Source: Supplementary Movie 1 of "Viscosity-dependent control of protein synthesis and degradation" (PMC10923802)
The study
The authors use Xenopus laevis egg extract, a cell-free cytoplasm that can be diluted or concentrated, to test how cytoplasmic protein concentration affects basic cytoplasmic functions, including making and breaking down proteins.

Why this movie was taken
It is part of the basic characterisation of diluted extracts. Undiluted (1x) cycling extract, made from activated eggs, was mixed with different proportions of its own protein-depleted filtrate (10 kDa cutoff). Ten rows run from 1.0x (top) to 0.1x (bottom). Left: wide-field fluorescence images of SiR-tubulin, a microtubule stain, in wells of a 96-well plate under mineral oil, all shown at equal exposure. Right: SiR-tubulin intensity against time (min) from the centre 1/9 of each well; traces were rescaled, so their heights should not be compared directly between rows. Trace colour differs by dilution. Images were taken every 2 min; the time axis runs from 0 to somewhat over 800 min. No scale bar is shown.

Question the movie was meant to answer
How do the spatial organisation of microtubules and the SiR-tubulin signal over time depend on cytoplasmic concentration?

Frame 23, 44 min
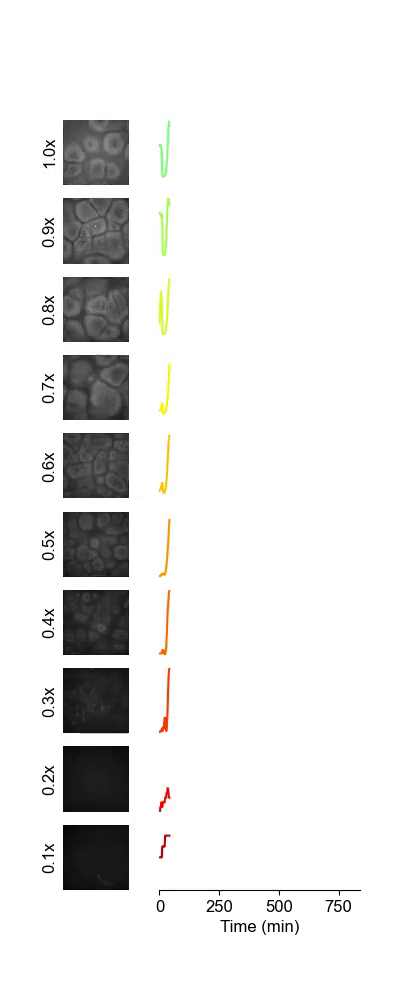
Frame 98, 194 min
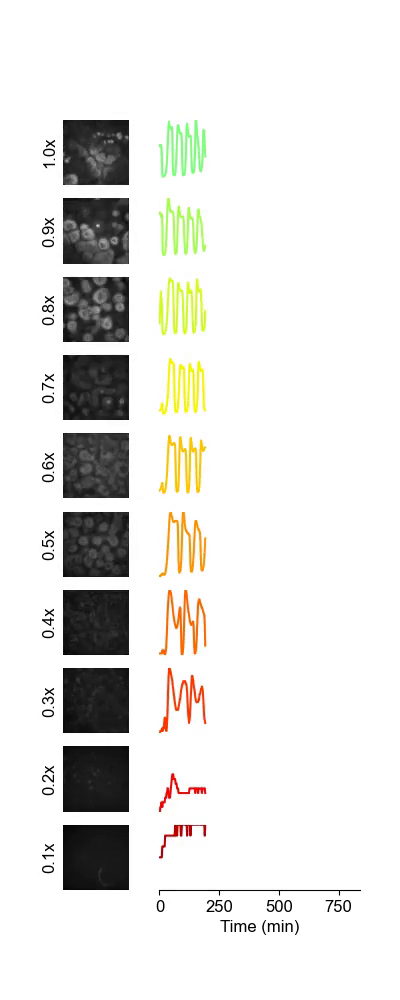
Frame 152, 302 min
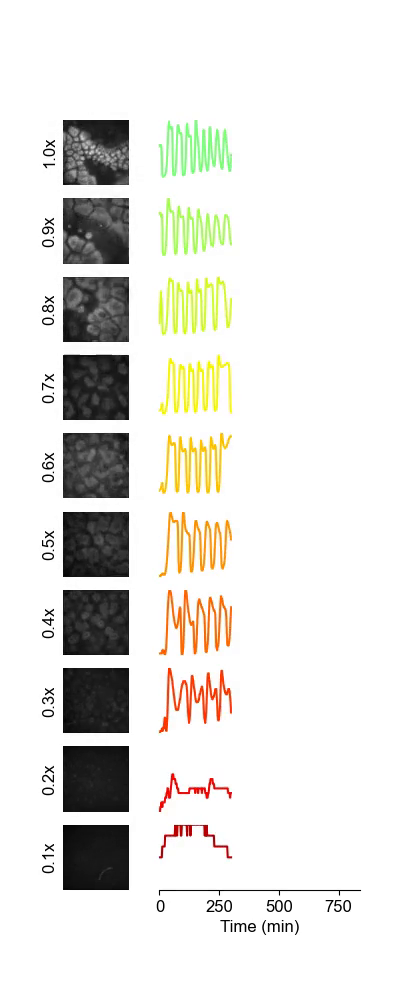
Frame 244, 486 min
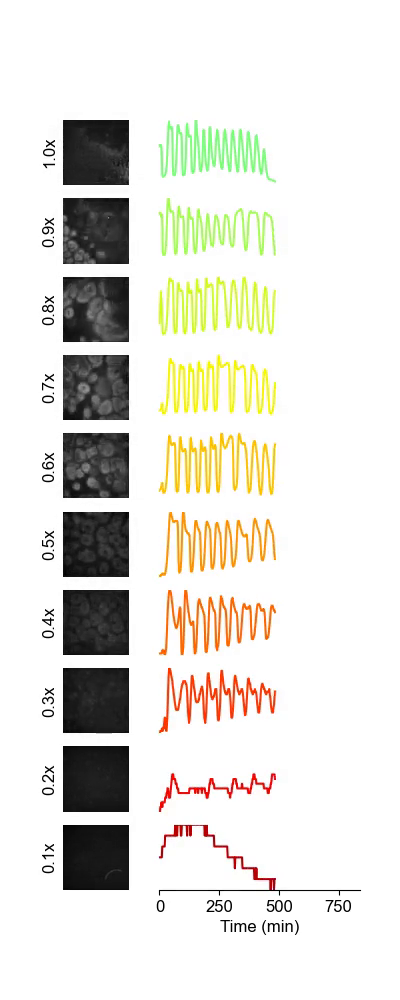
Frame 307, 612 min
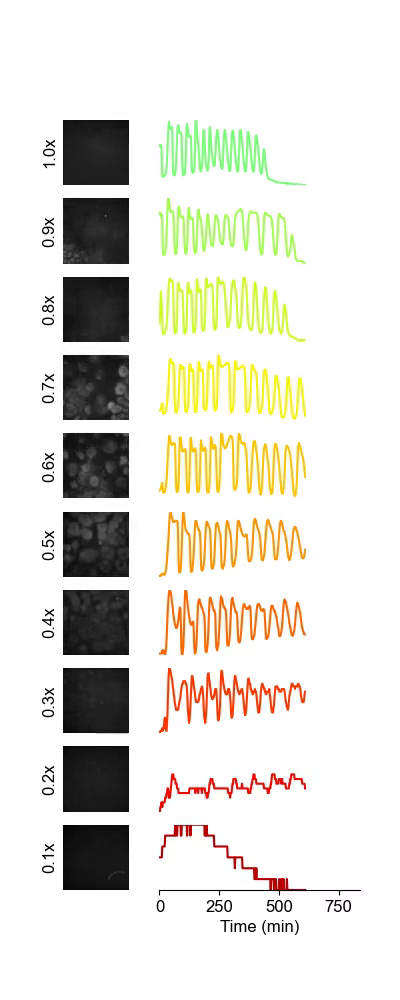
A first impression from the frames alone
A passive particle drifts away from the pacemaker side while the cytoplasm cycles, then stops once it falls silent. The bright point dismissed as a particle acts as an accidental flow tracer. It sits near the well centre until about 260 min, then moves toward the corner the waves travel to. By about 400 to 550 min it is displaced by very roughly a fifth of the well width. From about 574 min to the end it stays essentially fixed. The fibre-like curve at 0.1x shows no comparable shift, which argues against stage drift. Possible causes are a small net push from each wave of aster growth and loss, or crowding as compartments multiply on the leading side. Cell-cycle waves that ratchet cytoplasm in one direction would be a transport effect the notes do not describe. Displacements are read by eye from contact sheets.

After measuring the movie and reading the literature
Speck shifts mainly in two of eleven cycles
One bright speck in one dish of frog-egg cytoplasm really does shift about half a millimetre and stop when the cytoplasm goes silent, but most of the shift comes in only two of eleven cell cycles, so a steady push by every wave is not supported and the cause is untested.

The speck in the 0.9x well is real and moves, but it is one object in one well. Tracked every 2 min, it stays near the well centre until about 296 min, travels up and right, and rests from about 530-540 min, 0.55 mm (22% of the well) from its start. Its apparent speed is then 0.1 um/min, against 3.9 during the main run. The stop coincides with loss of cycling microtubule signal at that spot, which the source figure marks as apoptosis in the 1x and 0.8x wells. 

The tests that would settle the cause, many inert beads and dynein inhibition, cannot be run on these movies, and my measurement of the speck against its compartment centre failed. 

A push by every wave is not supported. Waves run up and right from about 222 min to the end, but 2 of 11 cycles supply about 71% of the motion along that axis. Four of the six cycles with directed waves give 40 um or less, and the last two slide across it. In favour of a wave bias, none of those six steps is negative. In the 0.3x well, two of two bright objects do not travel steadily with their waves. 

The first reader's control also fails: the 0.1x fibre turns over and then moves at least 0.26 mm in a well without visible compartments. Objects can therefore drift without visible waves. The different time courses argue against a moving stage. 

What is seen in the two productive cycles is a speck inside an aster, a fading boundary with a smaller up-right neighbour, and, in the second cycle, the speck ending near the middle of the enlarged compartment (by eye). Motion along the axis is then faster in interphase, +3.8 against +0.95 um/min, and faster than nearby compartments. Two results go the other way: outside that period total speed is higher in M phase, and in three other windows nearby patches move as fast as or faster than the speck. Bulk drift thus remains a strong rival. 

The pattern resembles published aster invasion followed by dynein-driven relocation of nuclei and lipids (PMC12979205), and asters carrying cytoplasm with them (PMC7759381). Fusion and dynein are inference here. I found no discussion of the speck in the source paper. The observation is partly confirmed, the wave ratchet is not supported, and compartment remodelling, at about 45%, is only the best of the untested causes.

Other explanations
(a) Bulk motion of the thin extract layer (crowding, spreading or contraction under oil), alone or as the main part: about 30%. For: patches move up in 5 of 6 windows; the 0.1x fibre moves at least 0.26 mm in a well with no visible compartments. Against: patches move much slower than the speck in the two main cycles; the speck stops at silence. The patch matcher may itself be biased along the waves, so the bulk speed is uncertain. 
(b) Ratchet by each directed cell-cycle wave: about 12%. For: of six cycles between the directed waves (222-542 min) five have positive along-axis steps and none is negative; along-axis motion is phase-linked at 296-540 min; it stops with cycling. Against: four of those six give 0, +29, +40 and +2 um, the best-fitted later waves (r2 0.86) move it little, and the last two cycles go across the axis; 0.3x objects do not follow their waves. 
(c) Stage drift: about 3%. Against: the 0.1x and 0.9x objects have different time courses, and the 0.3x objects in one field move in different directions. 
(d) Tracking or compression artefact: about 2%. Against: the speck is seen by eye in dark M-phase frames and both endpoints are clear. 
(e) Free diffusion: about 1%. Inferred from the paper's 0.36 um2/s for 100 nm beads, and it stops dead. 
The remaining 7% is unassigned.

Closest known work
Nearest: PMC12979205 (opened). In interphase-arrested or slowed Xenopus extract, asters invade and compartments fuse, and dynein relocates nuclei and lipids to the new centre; some invasions occur in cycling extract. Same: cargo ending near the middle of an enlarged compartment. Differs: known cargo and direct dynein tests there; here an unknown speck, cycling extract, no perturbation. Left as new: only the long track of one object over eleven cycles, with uneven steps. 
PMC7759381 (opened): asters carry organelles, ER and F-actin along as a gel; dynein-coated beads reach aster centres at a constant rate. Differs: single interphase. 
PMC11237086 (opened): mitotic and apoptotic wave speeds against dilution; the passages returned report no transport. 
PMC7314552 and PMC7755385, opened: pacemakers of mitotic waves; no particle drift in the passages searched. 
PMC3813724 and PMC9259616 (abstracts in a check, not opened): mitotic waves as mechanical waves, and pulsed cytoplasmic flows moving nuclei, in insect embryos.

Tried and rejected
Dense optical flow recovered an imposed shift but followed the wave front rather than material: (-22,+13) px where the speck moved (+2,+1); discarded. Interphase patch matching was used instead; its control recovered imposed shifts within about 0.15 px, but pull by the wave is not excluded, and some windows hold few matches near the speck (10 at 200-290 and at 480-524 min). Compartment segmentation was unstable and is not used. A nearest-peak tracker was pulled off by bright asters and replaced by Viterbi linking. The automatic search for other particles in Movies 1 and 2 mostly linked asters and is not evidence. Phase correlation of the 0.1x well failed across the fibre's change of shape; centroid and eye were used.

